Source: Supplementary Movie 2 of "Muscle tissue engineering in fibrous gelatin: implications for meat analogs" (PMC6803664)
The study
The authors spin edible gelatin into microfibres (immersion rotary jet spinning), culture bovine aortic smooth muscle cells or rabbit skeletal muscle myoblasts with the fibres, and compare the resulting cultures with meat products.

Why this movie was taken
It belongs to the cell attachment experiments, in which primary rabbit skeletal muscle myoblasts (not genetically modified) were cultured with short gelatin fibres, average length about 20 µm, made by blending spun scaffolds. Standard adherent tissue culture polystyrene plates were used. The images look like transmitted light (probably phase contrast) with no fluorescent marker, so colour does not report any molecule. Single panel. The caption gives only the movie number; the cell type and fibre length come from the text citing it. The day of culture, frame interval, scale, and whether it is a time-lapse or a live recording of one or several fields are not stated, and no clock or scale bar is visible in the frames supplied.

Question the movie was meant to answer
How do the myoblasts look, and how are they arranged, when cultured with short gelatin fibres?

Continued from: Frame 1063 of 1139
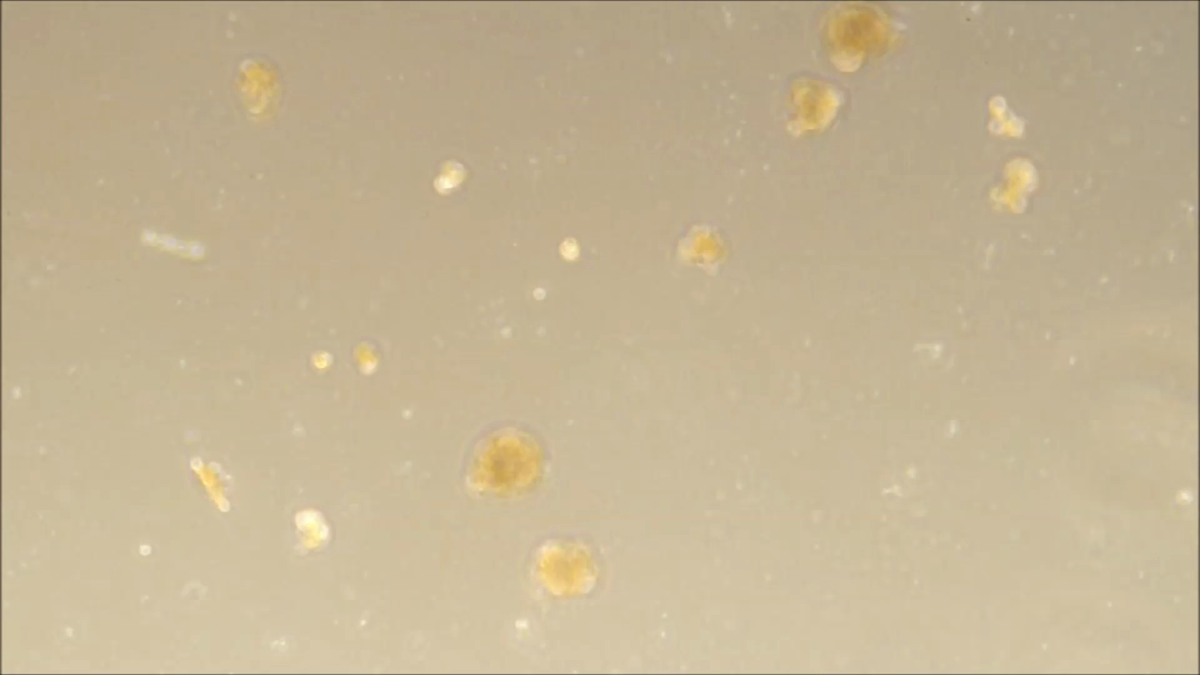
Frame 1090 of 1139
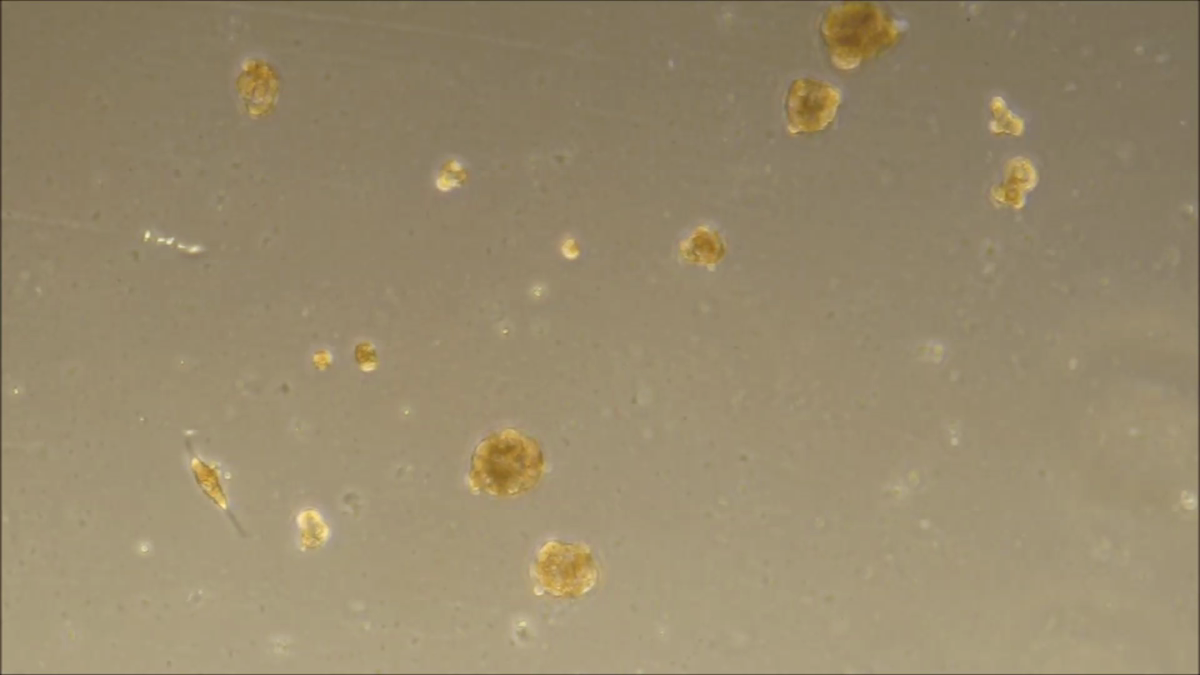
At least one myoblast here has probably gripped the plate and spread. As the focus moves, apparently down toward the plastic where faint scratches appear, the slender, bumpy body resolves into a tapered cell with a thin process at each end. Tip to tip it spans about six rounded-cell widths, which fits a bipolar myoblast held out by integrin adhesions and an actin and microtubule cytoskeleton. This weakens my earlier reading of it as a fibre studded with cells, though a cell stretched along a thin gelatin strand could look similar. The processes came into focus and did not grow.

The pale rod I called a bare fibre resolves into a row of bright points, so it may be beaded debris or fragmented gelatin instead.

Nearby myoblasts stay rounded or bundled. The aggregates now show separate bulging cells around grainy interiors, with no visible fibre core. Nothing sways, merges or crawls, so spreading and clustering coexist within one field.

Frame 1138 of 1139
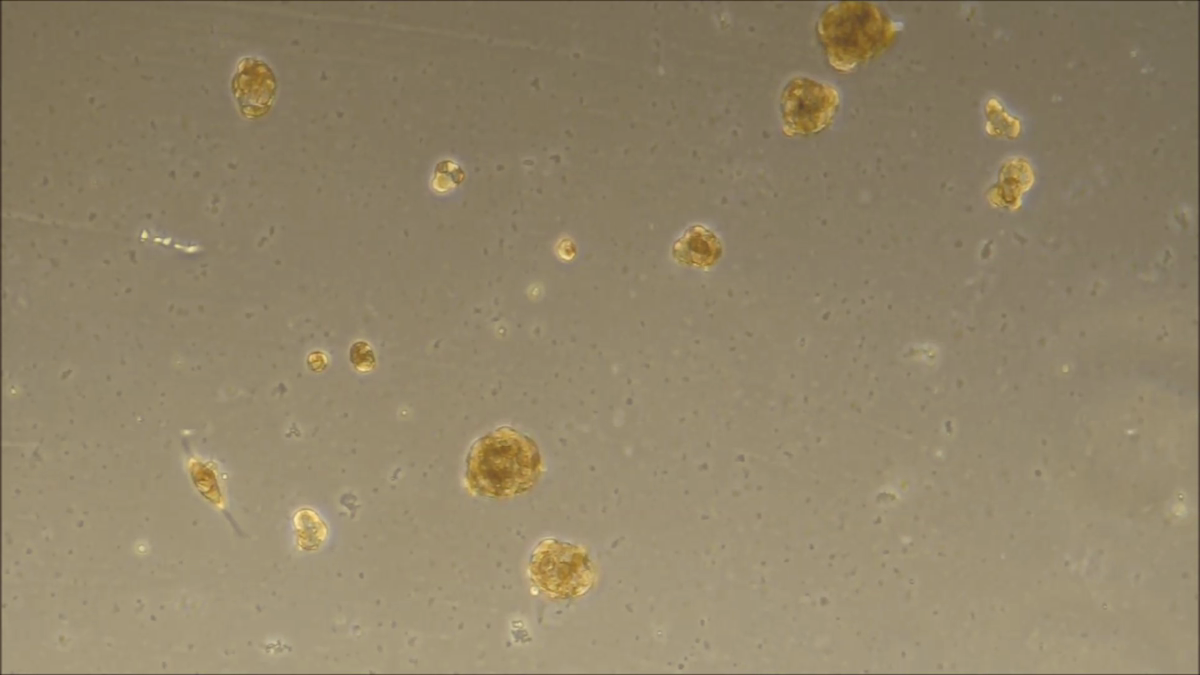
The myoblasts did not visibly reorganise before the movie ended. A small refocus, finished early in the interval, makes their boundaries clearer, and the final slight shift moves the whole field together. Small bodies now resolve into two or three closely fitted cells, and the large aggregates into cells packed around a dense interior, consistent with cadherin-based cohesion and cortical tension.

The spindle-shaped body keeps both processes, and its swollen middle now shows an oval outline, possibly a nucleus. That favours an attached, bipolar myoblast over a cell-studded fibre, though a thin gelatin strand beneath it cannot be excluded. Many tiny dark specks also sharpen and stay in place, so they probably rest on the plastic; they could be debris or gelatin fragments, and most are smaller than a rounded cell.

Overall, the movie shows mostly rounded or clustered myoblasts with occasional spreading. It does not show how the aggregates formed, nor whether gelatin lies inside them.

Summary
Myoblasts can stick to each other, to plastic and to gelatin. Here cell–cell cohesion appears to dominate: most cells are rounded or packed into compact aggregates, probably held by cadherins and actomyosin tension. A minority have spread on the plate. The movie is a live survey; no aggregate was seen to form or merge, and no cell to spread.

The survey moves set the medium sloshing, which acts as a crude test of grip. In frames 47–65, 87–103, 119–195 and 285–345, aggregates and many rounded cells swung back and forth and settled, while flat, angular or tapered bodies stayed fixed. Frames 457–1033 show aggregates closely, some with fitted outer cells (1006), one still rocking slightly after a move (953–1000). Frames 1063–1138 include a probable spindle-shaped myoblast.

Landmarks in 358 and 460 match at about twofold enlargement, and those in 1006 and 1138 match at half size. Both blackouts were therefore objective changes, not changes of well, and the aggregate that swayed and the later steady one are the same.

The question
The movie answers this partly. The myoblasts are mostly single rounded cells, small groups and compact aggregates scattered over the plate (frames 1, 262, 1006, 1138). Spreading is less common and patchy: one field (119–197) holds about half a dozen flattened cells beside two dense aggregates, and the clearest spindle, with two processes, is in 1138.

Their arrangement relative to gelatin is not resolved. The best early candidate, pale strands at an aggregate's margin, fails a test: the aggregate rocks across them while they stay fixed (47–65), so they are held by the plate and may be edges of a flattened cell. The nearby straight strand borders a broad granular body and may also be a cell edge. One strand near 260 drifts loose, and the rod in 1138 is beaded and may be debris. No fibre is visible inside any aggregate. Muscle-derived cells can form spheres in non-adherent culture (PMC4338034), so without a fibre-free control or time course the movie cannot show that gelatin caused the clustering.

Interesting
1. The large aggregate swung about a third of its width to each side after a move, yet returned to the same place. Aggregates in other fields, and loose debris at the higher magnification, shared a cycle of about 32 to 33 frames, which points to sloshing medium rather than elastic tethers. The sway is certain; weak attachment is likely, though weight or a small contact patch could set the rest position. Controlled flow, with integrin blocking and paxillin staining, would separate these.

2. Aggregates in frame 1006 have lens-shaped outer cells around a grainy interior, suggesting a tension-bearing surface layer. I am moderately sure of the layer, but not of its cause. Confocal imaging of actin, cadherin and labelled gelatin, with a viability dye, would test this and show whether the core is cells, fibres or dead material.

3. Spread cells that resist the flow share fields with rounded neighbours that do not (119–195), so the plate permits spreading. Cells may differ in identity, viability or time since settling. Coexistence is fairly sure; the reason is unknown. Long-term tracking followed by Pax7, MyoD and fibroblast-marker staining would help.

